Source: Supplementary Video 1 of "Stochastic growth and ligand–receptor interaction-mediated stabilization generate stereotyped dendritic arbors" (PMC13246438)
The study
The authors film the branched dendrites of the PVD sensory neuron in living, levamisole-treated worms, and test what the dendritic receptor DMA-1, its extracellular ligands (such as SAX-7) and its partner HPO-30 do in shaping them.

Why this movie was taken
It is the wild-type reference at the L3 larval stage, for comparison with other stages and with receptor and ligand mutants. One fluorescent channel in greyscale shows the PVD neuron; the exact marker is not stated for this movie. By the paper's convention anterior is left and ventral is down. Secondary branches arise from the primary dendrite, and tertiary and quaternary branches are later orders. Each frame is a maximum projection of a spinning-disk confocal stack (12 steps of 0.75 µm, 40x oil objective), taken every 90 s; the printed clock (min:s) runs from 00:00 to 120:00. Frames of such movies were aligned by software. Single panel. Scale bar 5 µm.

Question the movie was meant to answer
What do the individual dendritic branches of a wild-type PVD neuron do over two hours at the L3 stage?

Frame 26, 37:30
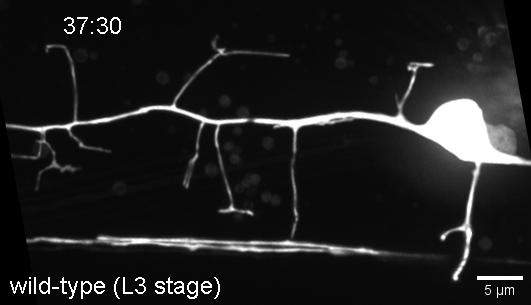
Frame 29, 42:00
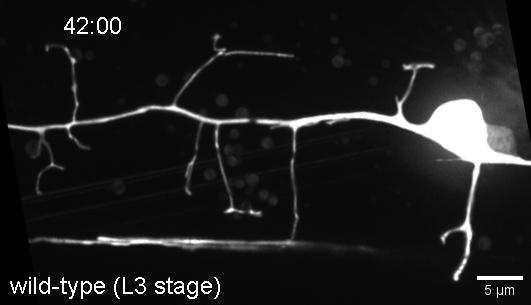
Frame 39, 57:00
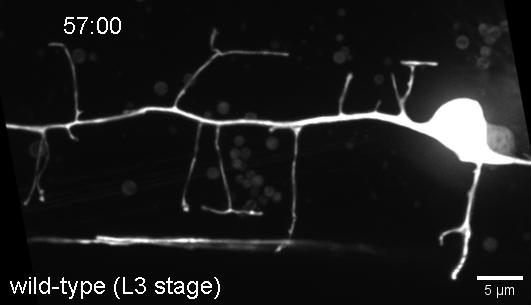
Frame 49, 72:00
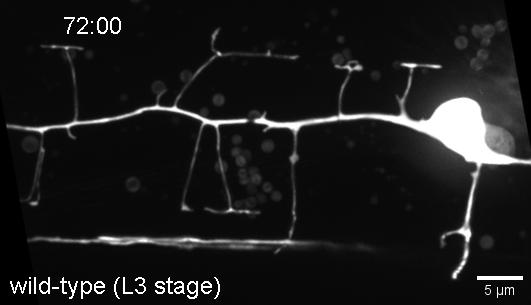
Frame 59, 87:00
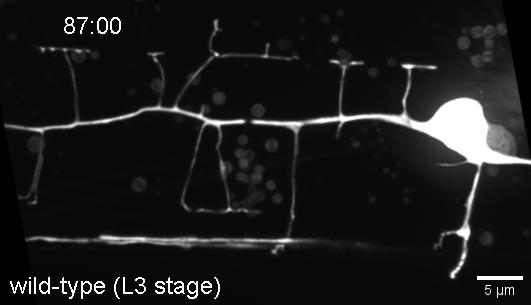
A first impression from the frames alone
Exploratory sprouts lengthen fast and shrink slowly. Several sprouts gain about 3–4 µm within one 90 s interval (frames 34–35, 37–38, 50–51, 54–55), while the failed ones take roughly 6–15 min to disappear. Lengthwise arms gain similar lengths only over tens of minutes. This is the opposite of a slow-growth, rapid-collapse cycle and suggests two growth modes: burst protrusion, then slow guided elongation. Slow loss may give a sprout time to find ligand.

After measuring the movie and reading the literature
Nerve sprouts lengthen in bigger steps than they shrink
In one film of a normal worm neuron, branch jumps of 2 µm or more within 90 seconds were mostly outgrowth (13 gains, 5 losses), with a similar bias in three mutant films, although fast collapses also happen and the cause is untested.

The decisive tests, imaging faster than 90 s with an actin reporter in several wild-type animals, cannot be run here; the cause is therefore untested.

A growing PVD dendrite constantly throws out thin sprouts. The first reader saw them shoot out in one frame and fade slowly. Part of that holds. The sprout at x≈343 goes from 0.8 to 4.2 µm between frames 34 and 35; the one at x≈204 from 1.2 to 3.8 µm at frames 50–51, then shrinks over 15 min. But only 1 of the 4 cited events reaches 3 µm in one step by line tracing (3 of 4 by masks). The slow-loss claim fails as a general rule: five wild-type losses of about 1.3–1.9 µm occur within one interval.

To avoid hand-picking I counted newly gained and newly lost stretches per 90 s with identical rules. Steps of 2 µm or more were 13 gains and 5 losses in wild type, 16/6 in dma-1(null), 45/11 in lect-2(null) and 40/14 in dma-1(ΔLRR). By eye, about 11 gains and at most one loss are real in wild type. The dma-1(null) movie argues against net growth as the reason, since its filopodia retract completely. It also means the bias does not need ligand contact; whether lingering helps a sprout find ligand is not tested.

Evidence against a strong version: large steps are 14% of wild-type gains and 8% of losses, a small difference; single retractions of 3.9 µm (dma-1) and 3.6 µm (lect-2) do occur; and in dma-1(null) detected gain (168 µm) exceeds loss (103 µm), so slow loss may be missed or losses undercounted. Fast retraction is rarer, not absent.

Three lengthwise arms grew 1.4–3.2 µm over 35–98 min without a persistent 1 µm step, a fourth did not grow and two could not be traced. Guided quaternary branches are reported to advance in rapid bursts, so two separate growth modes are not established.

The source paper partly has this: Fig. 5b shows new secondaries nearly full mean length by 1.5 min and, in recycling mutants, decay over minutes. Extended Data Fig. 1 plots totals only. Shi et al. 2021 (PMC8290545) is nearest, describing burst growth and ligand probing in this neuron. Fly class IV tips are nearly symmetric. What remains new is modest: a gain/loss step bias that persists in single movies lacking receptor or ligand. An early PVD time-lapse study could not be read.

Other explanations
1) Sampling or selection: long sprouts are noticed, short fast-collapsing ones are not. True for the '6–15 min' claim (five fast wild-type losses); it does not explain the unselected counts. About 30% as a contributor, about 10% as the whole story.
2) Net growth at L3 gives more gains than losses. The dma-1(null) movie argues against it (16/6), but there detected gained length (168 µm) exceeds lost length (103 µm), so either slow sub-1-µm loss is missed, as slow retraction predicts, or my method undercounts loss. About 15%.
3) More steps, not larger steps: the share of large steps differs little in wild type (14% versus 8%) and dma-1(null) (16/108 versus 6/71); clearer in lect-2 (45/142 versus 11/114) and ΔLRR (40/133 versus 14/114). About 25%.
4) Sprouts swinging into view from along the primary dendrite, where thin processes run. About 10%.
5) Granules, overlapping strands, threshold flicker: seen at wild-type frames 41–42, 63 and 66, in both directions. Under 5% as the whole story.
6) Ligand-anchored slow retraction: the bias is present without receptor, ligand-binding domain or LECT-2. Under 10%.
7) Two distinct growth modes: 3 slow arms support it; reported rapid bursts of quaternary branches speak against a sprout/arm division. About 35%.

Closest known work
Nearest: PMC8290545 (opened, passages; Shi 2021), same neuron, stage and 90 s interval. Same: rapid filopodial growth with pauses versus slow steady growth, filopodia suggested to probe for SAX-7. Differs: positive growth only, no growth-versus-retraction step comparison, slow mode is in unc-34/unc-115 mutants.
PMC13246438 (source, opened): Fig. 5b mean curves; no per-step distributions.
PMC12217211 (opened, passages; fly class IV): growth about 1.6, shrinkage 1.1–1.5 µm/min, nearly symmetric.
PMC12516318 (opened, passages; fly): actin burst before saltatory outgrowth.
PMC12680191 (opened, passages): stochastic secondaries, ligand-independent growth; no speed asymmetry in the passages read.
PMC2919608 (Smith 2010, PVD time-lapse): could not be opened.
Left as new: the gain/loss step asymmetry, and its presence without DMA-1 or LECT-2, in one movie each.

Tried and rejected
First gain/loss pass without sideways-motion filter (≥2 µm 14/4), superseded by a check. Checks gave no usable output. sax-7 movie rejected for wobble and stage label. Line traces at x≈168–172 and x≈159 contaminated by a neighbour branch or granule; the x≈383 trace missed a short sprout visible in a check (frame 39), so line tracing can miss short events. Ventral T and far-left arms failed. Frame 41–42 event at x≈45 (3.81 µm both ways) is overlapping strands. The dma-1(null) counts include a soma, a granule and a process false loss and one soma false gain. No statistical test was run on the counts.

